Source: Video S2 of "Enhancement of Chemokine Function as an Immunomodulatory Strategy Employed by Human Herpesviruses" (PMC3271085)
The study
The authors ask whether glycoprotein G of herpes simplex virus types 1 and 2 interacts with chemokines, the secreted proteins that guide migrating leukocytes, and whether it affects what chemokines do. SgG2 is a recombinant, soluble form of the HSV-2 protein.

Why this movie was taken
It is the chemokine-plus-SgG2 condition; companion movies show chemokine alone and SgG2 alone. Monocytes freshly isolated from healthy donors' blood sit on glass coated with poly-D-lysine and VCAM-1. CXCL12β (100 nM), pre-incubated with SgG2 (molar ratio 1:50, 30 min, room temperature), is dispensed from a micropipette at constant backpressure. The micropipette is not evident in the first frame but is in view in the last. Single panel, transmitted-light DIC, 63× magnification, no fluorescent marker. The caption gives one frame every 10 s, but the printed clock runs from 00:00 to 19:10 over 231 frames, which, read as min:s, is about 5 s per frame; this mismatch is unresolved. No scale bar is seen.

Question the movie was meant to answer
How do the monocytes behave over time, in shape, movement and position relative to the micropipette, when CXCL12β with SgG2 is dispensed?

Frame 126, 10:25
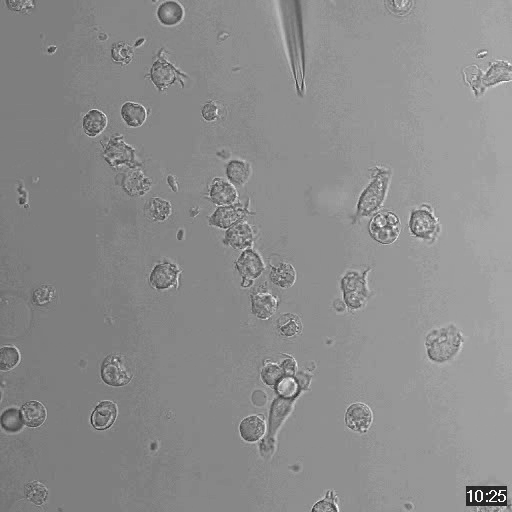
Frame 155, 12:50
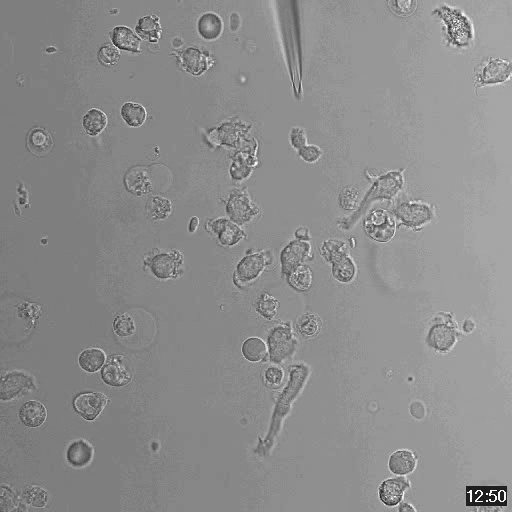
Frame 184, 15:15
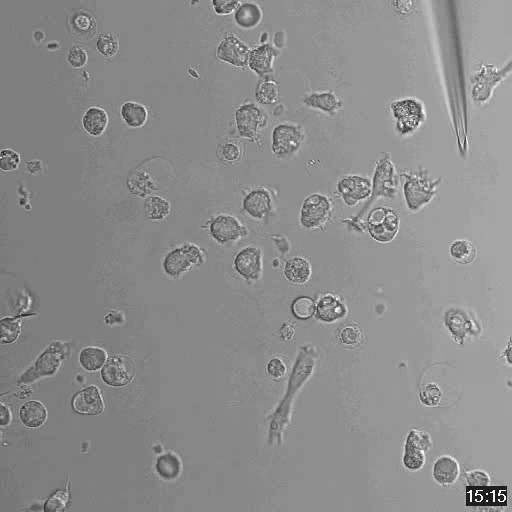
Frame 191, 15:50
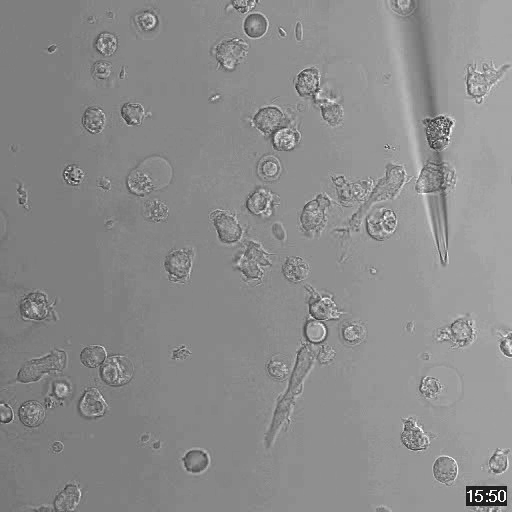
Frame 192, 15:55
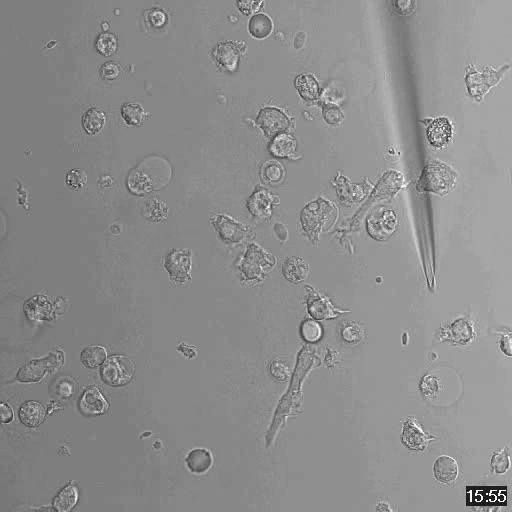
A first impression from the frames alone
The first arrival after the source jump looks lymphocyte-like, with a possible hourglass constriction during migration. This cell is clearly smaller and smoother than its neighbours. At 12:35 it is round, at 12:50 it appears as two joined lobes with a narrow waist, at 13:05 it is one elongated body with a small rear knob, and it touches the opening by 13:40. The knob is still present at 14:10. A waist and rear knob resemble the constriction and uropod known from migrating lymphocytes, which also respond to CXCL12. The inference is that the best responder may be a contaminating lymphocyte, or a monocyte using a more contractile, low-lamella mode. Pooling it with monocytes would bias any migration measure. Two touching cells at 12:50 remain an alternative.

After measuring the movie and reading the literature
A small cell squeezes through its own waist
In one event, a single small cell that reached the moved chemokine pipette first became hourglass-shaped and poured its body forward through a nearly still narrow waist, but the film cannot show whether it was a stray lymphocyte or a small monocyte.

What cannot be tested comes first: no stain marks lineage, nucleus or myosin, so cell type and mechanism stay open. The one indirect test of lineage went against the reader, since waists and rear knobs also occur on larger ruffled cells in the chemokine-alone film (4 hand-picked cells).

What is seen is a single event in a single cell. Frame by frame, it is one cell: it rounds up, pushes out a narrow front, becomes an hourglass, and drains forward until only a knob trails. The share of the body ahead of the waist rises from 0.38 to 0.95 over frames 154-159. Over frames 154-157 the waist shifts 3.0 px while the cell centre moves 11.7 px; drift is about 1 px or less. The waist is nearly still, not fixed: it shifted about 5 px while forming and about 2 px per frame after 157. Projected area also rose 30-45%, which a pure transfer between lobes does not explain; flattening or mask changes might. The reader's refutation, two separate cells at 12:50, is not met: no second cell arrives or leaves.

Identity is close to even. For a stray lymphocyte: about half the area of comparison ruffled cells, a compact body, and a near-fixed waist typical of crawling lymphocytes (established knowledge). Against: it was ruffled in sampled frames from 78 to 121, it ranks in the middle by size among all isolated objects, and the waist and knob are not specific. I give about 50% lymphoid, 40% small monocyte. A small cell in the SgG2-alone film also carries a knob, so a knob does not need chemokine plus SgG2; the full hourglass pass was not found in the other two films, by an incomplete screen.

'Best responder' is not supported. The cell was at the top of the line, near the new tip position; its speed rose from 3.0 to 3.8 px per frame, and the hourglass came about 30 frames after the pipette moved.

The passages read do not mention these shapes or the purity of filmed cells. Figure 6B holds a track resembling this cell's earlier path, so it was probably pooled as one of ten. Figure 6A seems to stamp movie frame 61 as 10:00 where the film reads 05:00.

The nearest paper opened shows T cells squeezing through an external barrier. What remains is one clear instance of a known kind of leukocyte movement, with cell type undecided.

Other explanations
1) Small monocyte in a temporary compact, contractile phase: about 40%. For: earlier ruffling, later fringes, waist/knob on 4 S1 cells. Against: about half the area of ruffled cells; no complete pass of this sort was found in a large cell, though S2 was not fully hand-checked. 
2) Another small blood leukocyte (NK cell, dendritic cell, basophil): about 9%; the film cannot tell. 
3) Two touching cells: about 1%. Against: one object before and after, and front and rear shares trade steadily. For: the area rise of 30-45%. 
4) Focus, drift or splice: under 1%; changes are gradual and drift small. 
5) Flow or suction from the tip as a contributor (not exclusive of the above): a few percent. No flow was measured, so this is open.

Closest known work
PMC3777879 (opened), nearest: T cells squeeze the nucleus through endothelium with myosin-IIA around and behind it, and have uropods. Same: a blood cell body passing a narrow place with a tail. Different: an external barrier makes the narrowing there; here the glass is open, and myosin and nucleus are unseen. 
PMC9614430 (opened): review of amoeboid motility with lymphocyte swimming and a hypothetical pinched, peristaltic mode; theory only. 
PMC11068741 (abstract only): THP-1 monocytic cells in VCAM-1-coated channels bleb with rear contraction, so contractile movement is not lymphocyte-only; confined, cell line. 
PMC3428288 and PMC2808253 (abstracts only): polarised T cells with uropods. 
The fixed constriction of crawling lymphocytes is textbook knowledge from memory; I did not find the original in my searches. 
Left as new: only one measured instance in this preparation, with cell type unknown.

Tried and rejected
A check: segmentation locked onto neighbouring cells, discarded. A check: the first hourglass screen missed the known event, so its empty result does not count. A check: the second screen recovered it (frames 155-157) but also returned touching cells, the printed clock and vacuoles, and was only partly viewed. A check: the displacement ranking put the focal 13-frame run (46 px) just below the 95th percentile (47.9), but it mixes floating discs and link switches, so no speed claim is kept. Dropped: any claim that the pipette move triggered the hourglass; any claim of being the 'best responder'. Physical speeds are not given: no scale bar, disputed time base.

